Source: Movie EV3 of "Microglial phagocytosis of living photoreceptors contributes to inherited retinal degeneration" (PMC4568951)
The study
The authors use rd10 mice, which carry a mutation in the rod photoreceptor gene Pde6b and model retinitis pigmentosa, to examine how retinal microglia and photoreceptors interact while rods degenerate.

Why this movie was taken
It is one of several live recordings of microglial behaviour in the outer nuclear layer, the layer of photoreceptor cell bodies. Retinas from rd10, CX3CR1+/GFP mice aged P21–24 were explanted, flat-mounted photoreceptor side up and kept at 32°C in flowing oxygenated Ringer's solution. Microglia express GFP (green). Hoechst 33342 labels all nuclei in the layer (blue). Propidium iodide (red; looks yellow or orange over green) is excluded by viable cells and enters nuclei when membranes become permeable. Single panel, confocal; movies were made as maximum projections of z-stacks and aligned in x–y. One stack per minute; the printed clock runs from 0 to 25 min over 26 frames. No scale bar is visible in the two frames checked.

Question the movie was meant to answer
How do microglia and their processes behave towards nearby photoreceptor cell bodies, and does the nuclear staining of those cells change over time?

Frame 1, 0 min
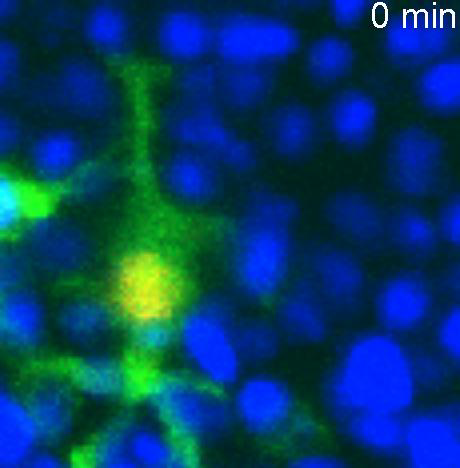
Microglia have entered the layer of rod cell bodies while the rods are degenerating. In a healthy retina, microglia mostly survey the synaptic layers and leave this layer nearly free of them. In rd10, defective rod phosphodiesterase is thought to let cGMP build up, overloading rods with cation influx, and many rods die around this age. Microglia can clear dead cells, but may also engulf stressed rods that are still alive. The recording probes this by pairing GFP-labelled microglia with Hoechst, which marks every nucleus, and propidium iodide, which enters only when membranes fail.

At the start, most nuclei carry Hoechst alone, so most cells still exclude propidium. One rounded nucleus is already propidium-positive and lies within strong microglial GFP, so that cell has lost its membrane barrier. It is probably a dying photoreceptor held by the microglia, but a permeabilized microglial nucleus is possible, and the projection could merely superimpose cells at different depths. A microglial process extends away from this site, while branches on its other side curve around Hoechst-only nuclei, suggesting contact with intact cells. Another GFP-bright microglia lies nearby. One frame cannot show whether contact precedes permeabilization or follows it.

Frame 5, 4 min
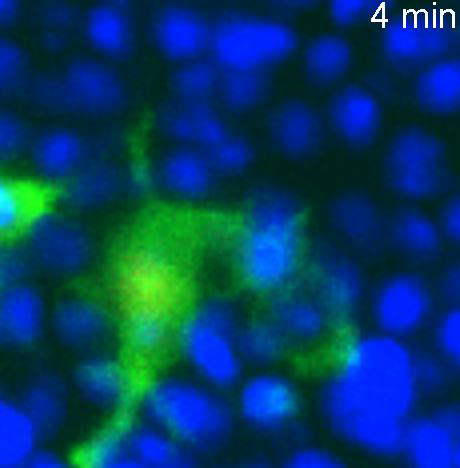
The central microglia is redirecting its reach: it withdraws some branches while spreading a new sheet among neighbouring rod cell bodies. Its long process loses nearly half its length by 3 min, and two branches on the opposite side of the soma also pull back, one of them uncovering a dim nucleus it had curved around. Meanwhile, GFP-labelled membrane passes over an adjacent nucleus and by 1 min outlines a group of dim nuclei beyond it, its far edge thickening from 2 min against a large Hoechst-bright nucleus. A separate GFP patch, with no visible link to the soma, swells beside another rod nucleus at 1–2 min and shrinks onto that nucleus by 4 min. Such rapid remodelling probably depends on actin assembly at the new fronts and contraction elsewhere. The curved outline could be an early phagocytic cup, but engulfment is not shown.

The contacted nuclei remain propidium-negative, so contact here comes without detectable membrane failure. The original propidium-positive body, which carries almost no Hoechst, dims slightly by 1 min, holds steady to 3 min, then drops sharply by 4 min. Such a step suits digestion or movement out of the imaged depth better than steady bleaching. Because the cell keeps its GFP and moves vigorously, its own nucleus is unlikely to be the permeabilized one, favouring an ingested or overlapping dead cell.

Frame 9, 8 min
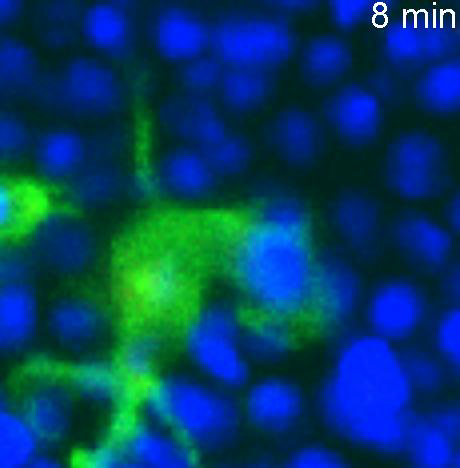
The central microglia is closing its curved sheet and drawing its contents toward its soma, which strengthens the phagocytic-cup reading. Until 5 min the sheet's far edge still touches the large Hoechst-bright nucleus. It then thickens into a continuous curved rim and releases that neighbour as it pulls inward. The dim nucleus inside shifts the same way, meets the brighter nucleus beside the soma by 7 min, and by 8 min the two appear as one larger Hoechst profile bordered by GFP. This is probably overlap in the projection rather than fusion. Actomyosin contraction of the cup could drive the movement, though sealed engulfment cannot be confirmed without depth.

Propidium still does not enter the enclosed nuclei, so any uptake under way involves cells without detectable membrane failure. The original propidium signal falls again by 5 min and is only a faint excess by 8 min. As it fades, a small Hoechst-positive body comes into view at its edge within the soma and brightens through 8 min. This could be compacted chromatin left from the dead cell, although a shift in depth could produce the same exchange.

Elsewhere the cell keeps probing: its long process regrows by 7 min, and from 6 min a branch extends again and curves around the same dim nucleus it had uncovered by 3 min. The separate GFP patch on the more distant nucleus is gone by 6 min.

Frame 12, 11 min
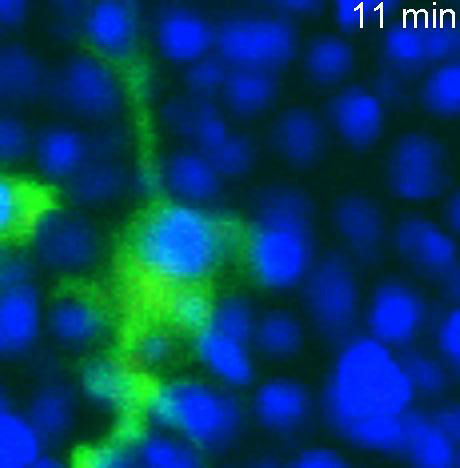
The microglia now draws one nucleus from its cup into its soma, which may be uptake of a cell in about three minutes. The combined Hoechst profile stretches toward the soma at 9 min and separates into two nuclei by 10 min, confirming projection overlap rather than fusion. One stays in place and loses most of its GFP border by 11 min; the other moves inward and ends up surrounded by strong GFP. Such selective transport suits a phagosome drawn in by actomyosin or microtubule motors; in other rd10 explants, microglia moved engulfed photoreceptors toward the soma (PMC4958518). The nucleus shows no clear propidium, so if this was uptake, the cell was taken in before detectable membrane failure. However, the microglia's own nucleus is not clearly identified, so its displacement within the cell remains an alternative.

The small Hoechst body near the former propidium site shifts to the side of the soma by 11 min, as a phagosome might. A GFP-poor pocket holding another faint Hoechst spot enlarges lower in the soma.

Probing continues around these events. The branch curving around the dim nucleus retracts, while a short spur curls over a nucleus beside the soma from 10 min. GFP briefly rings the more distant nucleus again at 9 min. The long process shortens at 9 min, then regrows and forks by 11 min.

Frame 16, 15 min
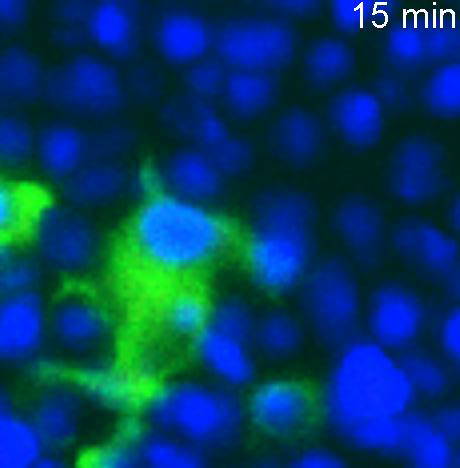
The microglia is shifting its effort from long-range probing to close wrapping of nearby cell bodies. Its long process loses its fork by 12 min and is a stub by 15 min, while the opposite arm extends again, curving along the Hoechst-bright neighbour it had released. The spur beside the soma keeps its curl over the adjacent nucleus. By 14 min a GFP rim returns around the more distant nucleus, last ringed at 9 min, and strengthens by 15 min. Its link to the soma is not visible, so a thin or out-of-range process, or another microglia, could have formed it. The rim resembles a phagocytic cup, and the nucleus within shows no propidium, again placing contact before any detectable membrane failure.

The nucleus in the soma is now a smooth oval, larger than most surrounding nuclei, and shows neither condensation nor propidium. This is compatible with the microglia's own nucleus or a recently ingested, still intact cell. The small Hoechst-positive body at the side of the soma becomes brighter and more sharply defined by 13 min, making it a better candidate for digested chromatin. The GFP-poor pocket loses its faint Hoechst spot by 13 min and partly fills, possibly through phagosome movement or shrinkage.

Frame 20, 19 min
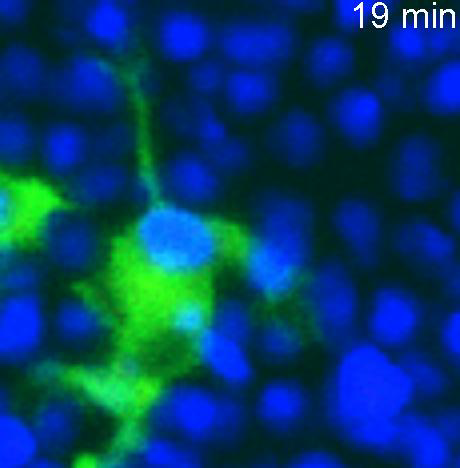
The microglia is sampling rod cell bodies and releasing some of them, so close wrapping does not commit it to engulfment. The GFP rim around the more distant nucleus shrinks to a cap by 17 min and is gone by 18 min, leaving that nucleus in place, Hoechst-positive and without propidium. The wrapping membrane has therefore withdrawn or left the imaged depth, with no detectable membrane failure. The spur beside the soma also uncurls from its neighbour by 18 min. At 18 min the lower branch once more rings the dim nucleus it wrapped at 6–8 min, and the ring is already fainter at 19 min.

Meanwhile, the long process regrows from its stub by about two nuclear diameters, mostly by 17 min, then forks among rod nuclei at 19 min, probably through new actin assembly at its tip. The shift away from long-range probing was thus only temporary. From 18 min the opposite arm also spreads a faint sheet past its Hoechst-bright neighbour toward a dimmer nucleus.

Within the soma, the small Hoechst body stays put, consistent with retained chromatin, and the GFP-poor pocket clears again and persists, arguing against steady phagosome shrinkage.

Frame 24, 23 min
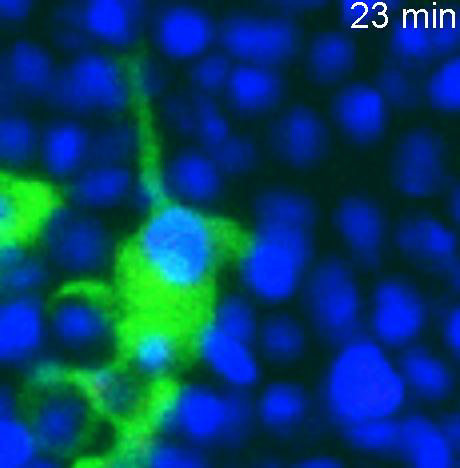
The microglia is returning to nuclei it has wrapped before, rebuilding cups on one side of its soma as it gives up contacts on the other. The spur beside the soma curls again over the same adjacent nucleus by 21 min and thickens into an arc by 23 min. From 22 min GFP also outlines the dim nucleus beyond the lower branch once more, forming a nearly complete ring by 23 min. Meanwhile, the opposite arm's sheet is gone by 22 min. The long process spreads its fork widest at 20 min and then loses it, without retracting to a stub. Local actin assembly probably builds the cups, and repeated wrapping of the same two nuclei suggests either renewed interest in those cells or processes confined to the same gaps. Neither wrapped nucleus shows clear propidium.

Inside the soma, the small Hoechst body shifts from the side toward the base of the lower branch, spreading at 21–22 min and becoming compact again by 23 min. The GFP-poor pocket also disappears from its old site as another opens deeper in that branch. This suggests mobile phagosomes, so the body's earlier stillness was only temporary, though overlapping depths could mimic some of this movement.

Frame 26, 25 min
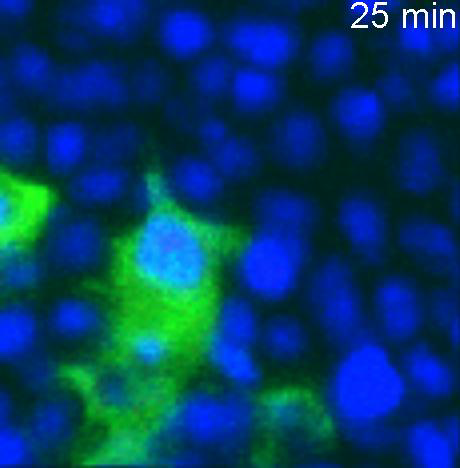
A weak propidium signal appears within the nucleus held in the soma at 24 min and persists at 25 min, the first sign that this nucleus may be losing its membrane barrier. It forms a small spot where GFP is relatively weak, so GFP spillover does not readily explain it, and it is far fainter than the propidium-positive body seen at the start. If real, it favours an ingested cell over the microglia's own nucleus, because the microglia is still remodelling; engulfed photoreceptors in other rd10 explants sometimes gained propidium inside phagosomes (PMC4958518). A propidium-bearing remnant passing over or under the nucleus could look the same.

The microglia is also giving up the contacts it had just rebuilt. The ring around the dim nucleus beyond the lower branch opens by 24 min, and the arc over the nucleus beside the soma thins to a faint spur by 25 min. Both nuclei stay in place, Hoechst-positive and without clear propidium. The long process shortens quickly to a stub, probably through actin disassembly and contraction. GFP in the soma dims by 25 min and several nuclei change brightness, so a shift in depth may exaggerate the losses.

At the same time, GFP returns to the more distant nucleus at 24 min and becomes an arch there by 25 min; its parent cell is still unclear. The small Hoechst body persists in the soma, while the pocket in the lower branch narrows, consistent with phagosome remodelling or changing overlap.

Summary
Microglia in the degenerating rod layer repeatedly sample rod cell bodies by extending processes and sheets, wrapping some cells and then usually withdrawing. At 0 min the central microglia overlapped one propidium-positive body, which held its signal to 3 min, lost most of it by 5 min and was nearly gone by 8 min. As it faded, a small Hoechst body appeared at its edge and later moved through the soma. Over 1–8 min the cell spread a sheet around neighbouring nuclei and drew it back. At 9–11 min a Hoechst-positive nucleus without clear propidium moved from this arm into the soma, leaving its neighbour behind; at 24–25 min it showed a weak propidium spot. This could be engulfment of an intact cell or movement of the microglia's own nucleus. The long process repeatedly shortened and regrew, with stubs at 15 and 25 min. GFP wrapped the same few nuclei repeatedly: a distant one at 0–4, 9, 14–17 and 24–25 min, one beyond the lower branch at 0–1, 6–8, 18 and 22–23 min, and one beside the soma at 10–15 and 21–23 min. Actin remodelling probably drives the probing, though it was not imaged.

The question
This movie answers it partly. It shows clearly that microglial processes contact and wrap propidium-negative nuclei, repeatedly and often reversibly, so contact does not require prior membrane failure. Nuclei wrapped and released did not clearly gain propidium. Two staining changes occurred: the initial propidium body faded, mostly at 3–5 min, and a weak spot appeared at 24–25 min in the nucleus drawn into the soma, about 13 min after its arrival and beyond what GFP spillover predicts. Together with the 8–11 min sequence, this is compatible with engulfment of a viable photoreceptor followed by loss of its membrane barrier, an order reported in other rd10 explants (PMC4958518). Projection hides depth, the microglia's nucleus is not independently marked, and the late signal lasts only two frames, so neither engulfment nor permeabilization is proved.

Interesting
1. The nucleus drawn into the soma is the only full-sized one clearly seen there afterwards. Its smooth, large oval would suit the microglia's own nucleus, but its late propidium spot in a still-active cell favours an ingested rod (low to moderate confidence). In a companion recording, a nucleus inside a motile microglia also gained propidium, over about half an hour, though its identity is uncertain too. Full z-stacks with separate rod and microglial nuclear reporters, and longer recording, would decide.

2. The initial propidium signal dropped mostly within two minutes, and a small Hoechst body emerged beside it. This could mean digestion and compaction of a dead cell in a phagosome, but a depth change remains possible (low to moderate confidence). In another companion recording, a propidium body inside a microglia also held its signal and then faded, while dim free specks persisted, which argues against simple bleaching. Compare free and engulfed propidium-positive nuclei in 3D, with lysosomal dyes and acidification blockers.

3. At least three nuclei were wrapped again after release, at irregular intervals of minutes, and the long process regrew along nearly the same corridor. Microglia may revisit particular cells or follow permissive gaps (high confidence for recurrence, low for targeting). Track contacts in 3D against phosphatidylserine exposure and Müller glial labelling.

